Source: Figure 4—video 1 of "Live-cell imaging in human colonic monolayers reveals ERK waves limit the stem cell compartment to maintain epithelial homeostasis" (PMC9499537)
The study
The authors grow human patient-derived colonic organoids as flat monolayers and film single cells to study how the epithelium is organised and what ERK kinase signalling does in it. The line used here, GiLA1, comes from an adenomatous polyp. Its monolayers contain densely packed clusters of cells, called nodes, surrounded by less dense non-node cells.

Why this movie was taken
To follow ERK activity over time in a single node and its surroundings; no drug treatment is stated. Left panel (label Far Red): H2B-iRFP670, marking nuclei, in purple/magenta. Right panel (label Red): ERK-KTR-mRuby2, in white, same field. The reporter is read by location, not overall brightness: mostly nuclear signal means low ERK activity, mostly cytoplasmic signal (dark nucleus) means high ERK activity. One image every 7 min for about 10 h; printed clock 0 to 9.916 h. Scale bar 100 µm.

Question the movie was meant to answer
How does ERK activity compare between the node and the surrounding cells over time, and how do cells behave in each region?

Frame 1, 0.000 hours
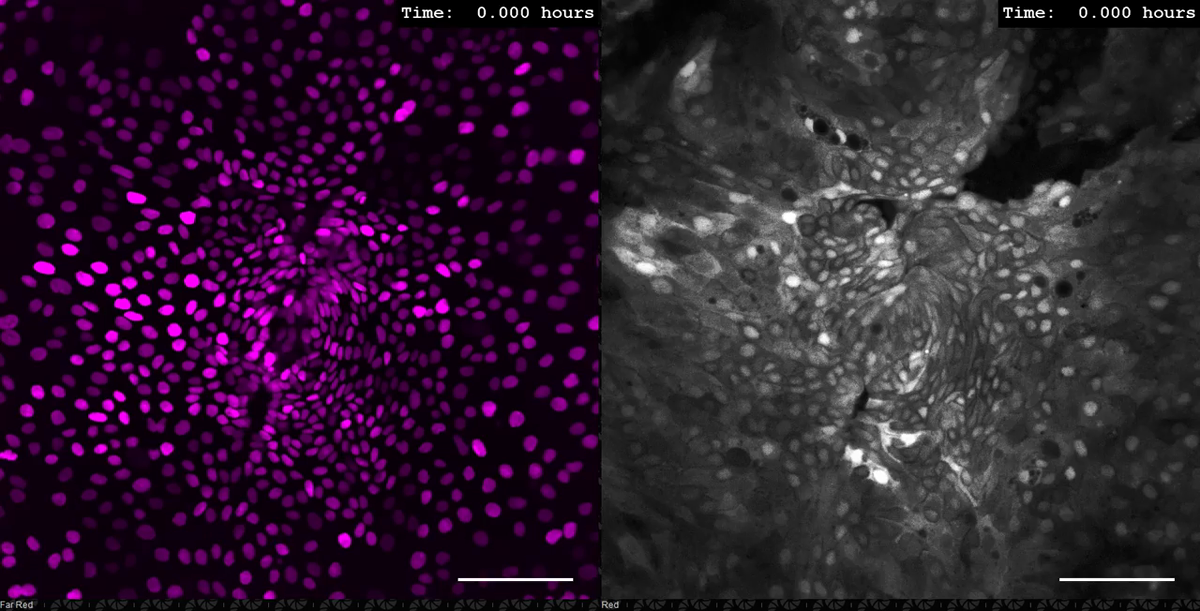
This is a human colonic epithelium from an adenomatous polyp, grown as a flat sheet in which cells sort into a crowded node and a sparser surround. In epithelia generally, growth factors such as EGFR ligands drive ERK through Ras, RAF and MEK, and ERK in turn influences proliferation, survival and movement. Active ERK phosphorylates the KTR and drives it out of the nucleus; when ERK falls, the reporter returns. H2B marks every labelled nucleus, so position and division can be followed alongside signalling. The movie asks whether ERK activity and cell behaviour differ between the two regions.

At the start, the node cells are tightly packed, with small, often elongated nuclei curving around a centre where they overlap, probably because the tissue is bunched or layered there. Away from it, nuclei become larger, rounder and more widely spaced, as expected of cells spread thinly. ERK is already uneven. Most node nuclei hold more KTR than their cytoplasm, indicating low ERK, although contrast is modest at the centre and some flank cells are dark. Spread cells flanking the node, to the left, above, right and below, more often have nuclei level with or darker than their cytoplasm, indicating intermediate or high ERK. The very bright cells probably just express more reporter. One frame cannot separate stable differences from transient pulses.

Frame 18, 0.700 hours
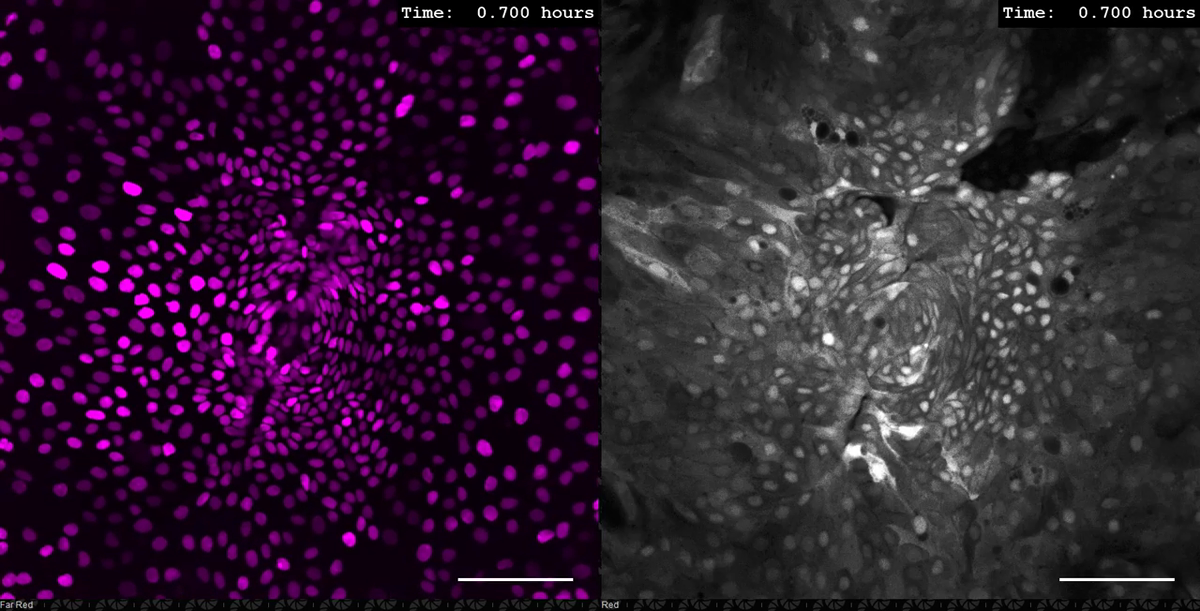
A belt of ERK activity moves outward through the surround while cells nearer the node switch off. Above the node and toward its lower right, the zone with the darkest nuclei shifts tens of micrometres farther out between about 0.2 and 0.5 hours, roughly 3–5 µm per minute, and far upper-left nuclei darken in the same period. Such spread resembles the radial ERK waves that dying cells launch in another epithelium through EGFR [PMC11308913], but the start of this one lies before the movie, so its source is unknown. Behind it, many nuclei along the node's upper rim and outer flanks gain KTR within the first quarter to half hour; H2B-marked nuclei stay nearly in place, so the reporter moved within cells. That gain is partly transient on the upper-left flank. The curved centre changes little.

One of the strongly expressing cells in the left surround loses nuclear KTR by about 0.47 hours and stretches into a strip, while its companion keeps a bright nucleus, so even neighbours differ. Left-surround nuclei close to the node shift about 8 µm toward it and the node's slit tightens, suggesting that the sheet is drawn inward.

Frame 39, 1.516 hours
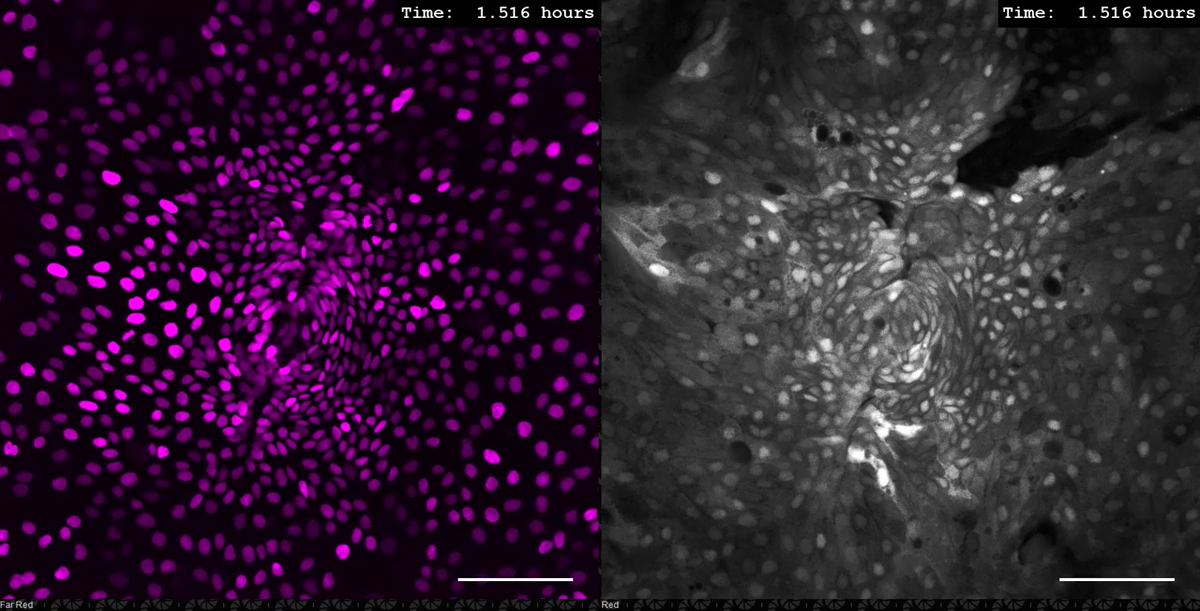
ERK activity now drops across much of the surround. From about 1 hour, many spread cells on both sides that had looked intermediate or high develop KTR-bright nuclei. One strongly expressing, stretched cell in the left surround follows: it shortens and its reporter gathers in the nucleus by 1.2–1.4 hours, so its high-ERK state was transient, and by 1.5 hours its nuclear signal is already weakening again. Its companion stays KTR-bright throughout. Meanwhile, some cells on the node's upper-left flank, earlier strongly nuclear, lose contrast. The difference between node and surround therefore shrinks without disappearing, because few nuclei in the curved centre are dark at any time.

Cells also divide near the node. On its sparser side, one H2B-marked nucleus turns mottled, forms a bar by 0.8–0.9 hours and splits by about 1.17; its two daughters then move apart, so this is a completed division. A second nucleus on the same side condenses into an irregular bar by 1.5 hours, probably entering mitosis. The node's lower slit stays narrow as cells keep closing in.

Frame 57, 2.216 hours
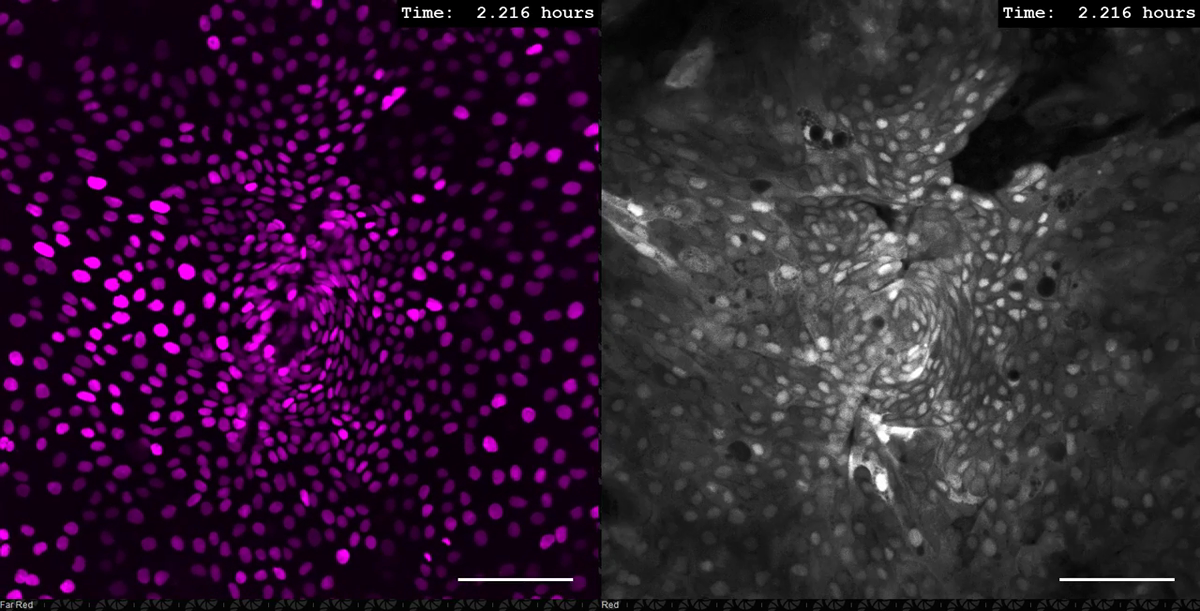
ERK fires again across the left and upper-left surround. By about 1.75 hours most upper-left nuclei are level with or darker than their cytoplasm, and both strongly expressing cells lose nuclear KTR and stretch, then regain bright nuclei by 2.2 hours. This second rise and fall, roughly an hour after the first, suggests that ERK reactivates and is then shut off, probably by feedback on the pathway. Stretching accompanies both pulses, so ERK may promote spreading, though the order does not prove cause. By contrast, many cells on the node's right flank keep KTR-bright nuclei, indicating sustained low ERK there; contrast weakens on its left flank.

Three cells divide. The condensed bar beside the node splits at about 1.9–2.0 hours and the daughters separate; a nucleus within the node's right flank forms a bar and splits by 1.87, so low ERK does not exclude division there; and a lower-right surround cell forms a plate and divides by 2.1. Left-surround nuclei shift roughly 10–15 µm outward while the node's core stays nearly fixed, suggesting greater mobility outside it.

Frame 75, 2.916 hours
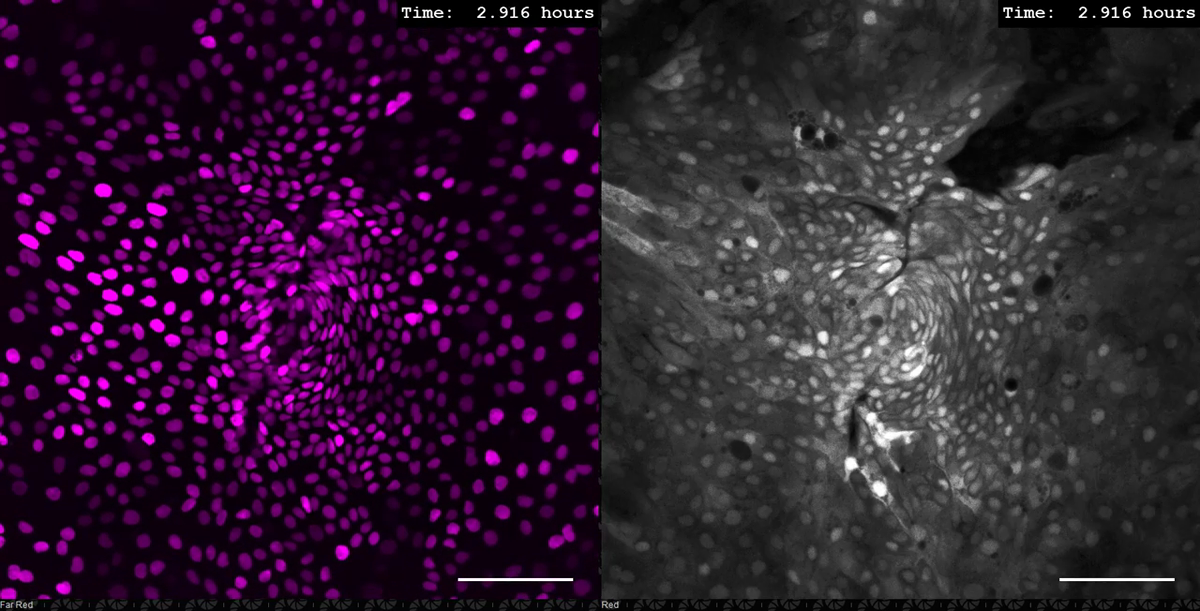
ERK fires a third time in the left surround, while much of the node stays low. The strongly expressing surround cells keep KTR-bright nuclei until about 2.6 hours, then lose nuclear contrast and stretch into strips by 2.8 hours, roughly an hour after their last rise. Some dimmer neighbours join, but this rise is smaller than the previous two: most upper-left nuclei were KTR-bright near 2.6 hours and only a minority darken by 2.9. The partly shared timing suggests signal passing between cells, as in mouse intestinal organoids, where pulses spread by shed EGFR ligands [PMC5988836], although a common cue would look similar.

In the node, the upper rim, right flank and curved centre still hold KTR in the nucleus. A pulsing surround and a quieter node therefore continue side by side.

Left-surround nuclei drift another 8–12 µm outward past a nearly stationary core. One becomes mottled, possibly entering mitosis. The large gap extends, so its edge does not close steadily; tension in the sheet probably fluctuates.

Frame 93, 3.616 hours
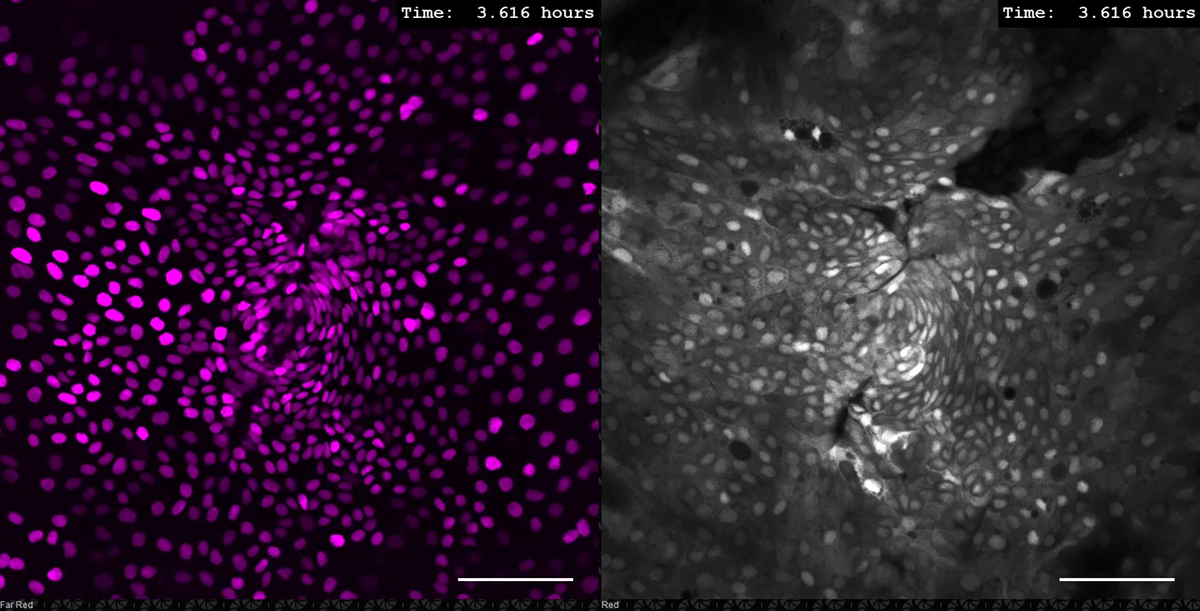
The third ERK pulse in the left surround shuts off quickly. The strongly expressing cells are still stretched with weak nuclear contrast at about 3.03 hours, but their KTR is back in the nucleus by 3.15, so this high state lasted only about 20 minutes. Many dimmer neighbours also become KTR-bright, which fits rapid dephosphorylation after an upstream input fades. One of the strongly expressing cells then fires alone: it loses contrast at 3.4–3.5 hours, about 35 minutes after the last pulse, and is recovering by 3.6, while its companion stays KTR-bright. Timing is therefore partly each cell's own.

The node stays mostly quiet. Its curved centre holds many KTR-bright nuclei and its lower right flank becomes slightly more nuclear, although the upper rim remains less contrasted.

Left-surround nuclei drift outward another 10 µm or so while the core stays put, and the lower slit widens, consistent with outward pull. The mottled nucleus resolves into two compact, facing H2B bodies by 3.27 hours that separate and then round up, so it divided.

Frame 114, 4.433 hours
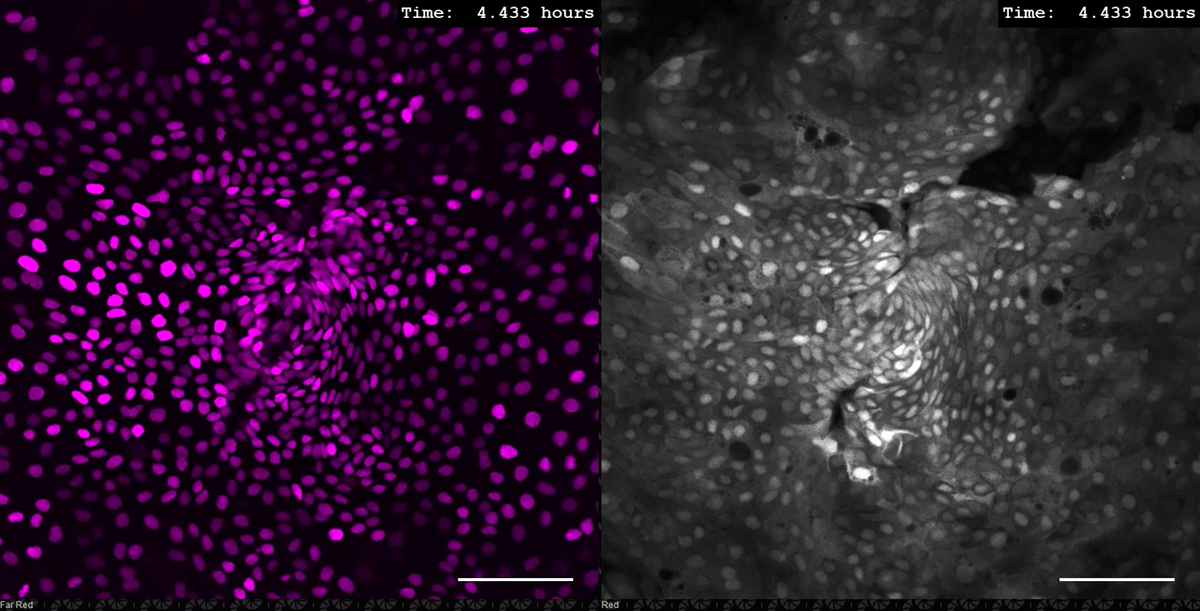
The left surround has a mostly quieter interval. Few nuclei near the node's left side are now dark, and the strongly expressing cells both show KTR-bright nuclei by about 3.75 hours. One then fires again, losing contrast at 4.1–4.2 hours while its neighbour keeps a bright nucleus, and by 4.43 hours both are nuclear. Such solo pulses mean that timing is probably set partly by each cell's own recovery from feedback, and not only by a shared cue.

Much of the node's core remains KTR-bright, and cells on its upper-left flank regain nuclear contrast, with a few still dark inside brighter cytoplasm. Low ERK is thus the usual node state, though not a uniform one. At the node's right edge a dim H2B nucleus condenses into a bar by 4.3–4.4 hours, probably entering mitosis.

Outward drift has become uneven. Far-left nuclei move a few micrometres inward, while cells nearer the node creep outward and the core stays put. Neighbours are probably pushing against one another. Strongly expressing cells beside the lower slit shorten, consistent with retraction.

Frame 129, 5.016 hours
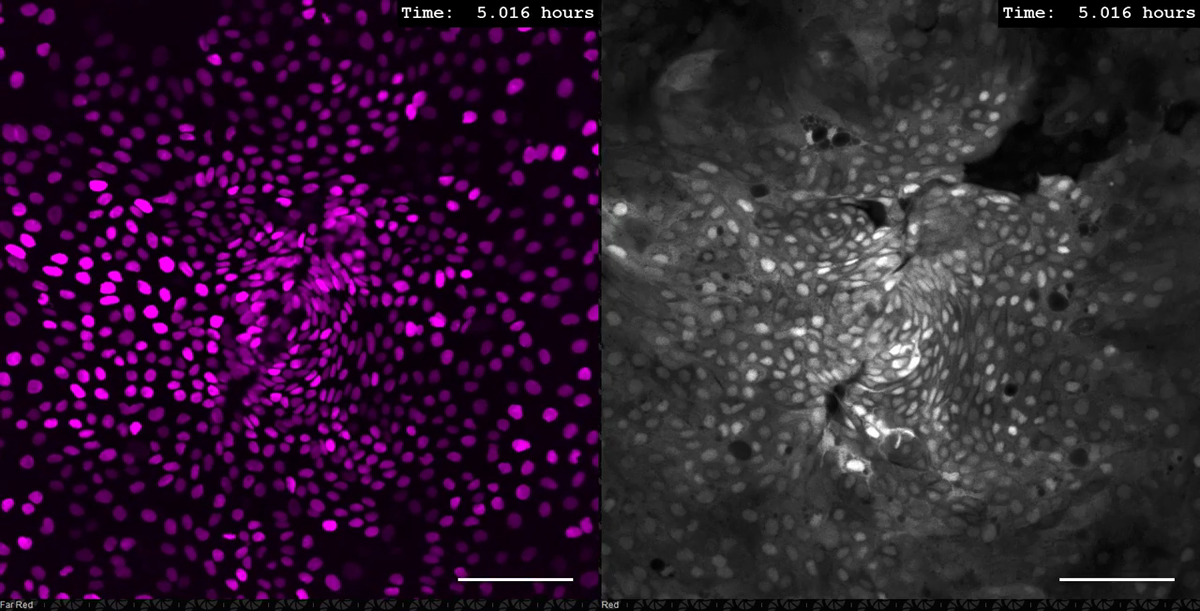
ERK rises broadly in the upper-left surround, while the strongly expressing cells beside it share a brief, partial pulse. From about 4.5 hours nearly half the upper-left nuclei are level with or darker than their cytoplasm, and many remain so at 5.0; this is a slower rise than the earlier pulses, perhaps a sustained input or overlapping cell-by-cell firing. The two strongly expressing cells lose much nuclear KTR together at 4.67–4.78 hours, then regain bright nuclei and shorten by 5.0. Far-left nuclei shift about 10–12 µm over the interval against roughly 7 µm nearer the node; the shortening cells may tug their neighbours, but other pulls are possible.

The node again looks quieter: its core and flanks, including the upper-left one, stay largely KTR-bright.

Cells divide on two sides. At the node's right edge the condensed bar splits by 4.67 hours and the daughters persist. Below the node, a nucleus turns mottled at 4.8 hours and condenses into a bar by 4.9, probably entering mitosis; its chromosomes have not visibly separated.

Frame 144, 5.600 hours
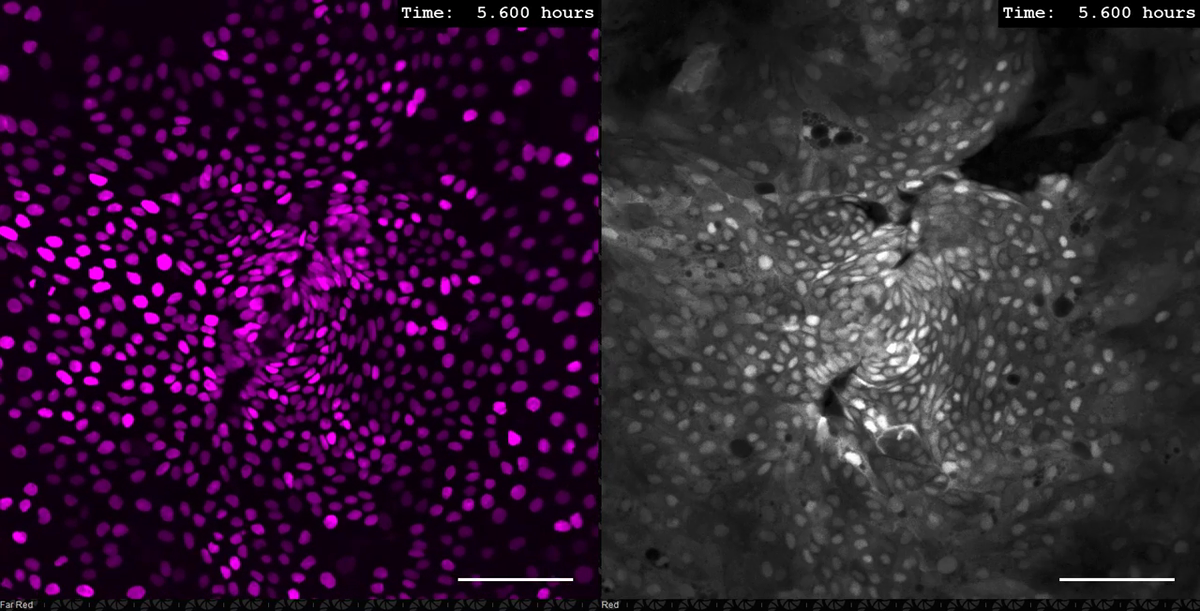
The upper-left surround stays in a raised ERK state, and one of its strongly expressing neighbours fires alone while much of the node stays quiet. That cell holds the KTR in its nucleus until about 5.13 hours, then loses nuclear contrast and stretches by 5.37, roughly 40 minutes after its previous pulse, and is still flat at 5.6. Its companion keeps a bright nucleus throughout. Such quick re-firing in one cell suggests that the input persists and that feedback repeatedly interrupts it, with the two cells recovering at different rates.

In the node, the curved centre and right flank keep many KTR-bright nuclei, so low ERK there is fairly sustained. Cells beside the lower slit lengthen as the slit opens slightly, probably under tension.

Two divisions finish in the surround. Below the node, the condensed bar splits by 5.25 hours. In the left surround, an irregular, condensed H2B body forms a bar by 5.25 hours, splits by 5.48, and its two halves lie about 15 µm apart at 5.6. Outlying nuclei there shift roughly 10 µm along the node's flank rather than straight outward, while the core stays nearly fixed, so the earlier outward drift is not a constant direction of migration.

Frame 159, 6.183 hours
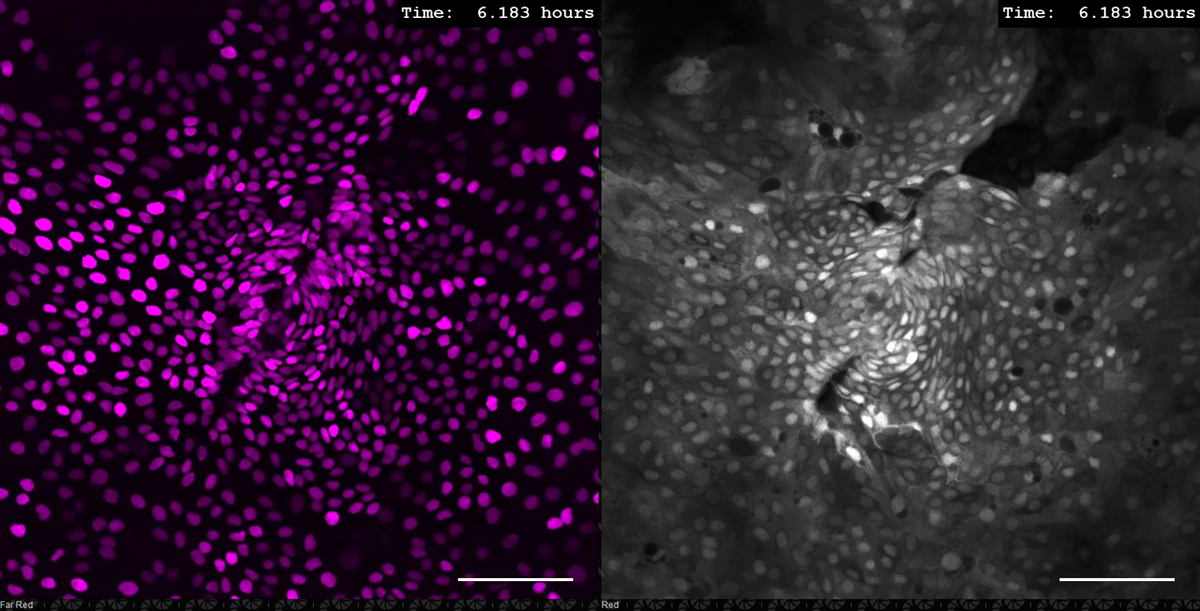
ERK recovers in the left surround but not in every cell. Many dim left-surround nuclei are KTR-bright by about 5.95–6.07 hours, consistent with dephosphorylation after feedback or a fading input. The strongly expressing cell that fired alone recovers only partly, near 5.8 hours, and is flat again by 6.07; its companion, nuclear for the last hour, follows at about 6.18. So these two drift back into step as their neighbours quieten. Above them, the upper-left surround keeps many nuclei level with or darker than their cytoplasm, extending the broad rise there.

The node's curved centre, right flank and most of its upper-left flank remain KTR-bright throughout, strengthening the case for lower, steadier ERK there.

The two daughters of the left-surround division persist as separate H2B bodies. Left-surround nuclei slide roughly 5–10 µm along the node's flank, while the core barely moves, probably because crowding restrains it. The lower slit stretches into a longer opening, consistent with continued tension.

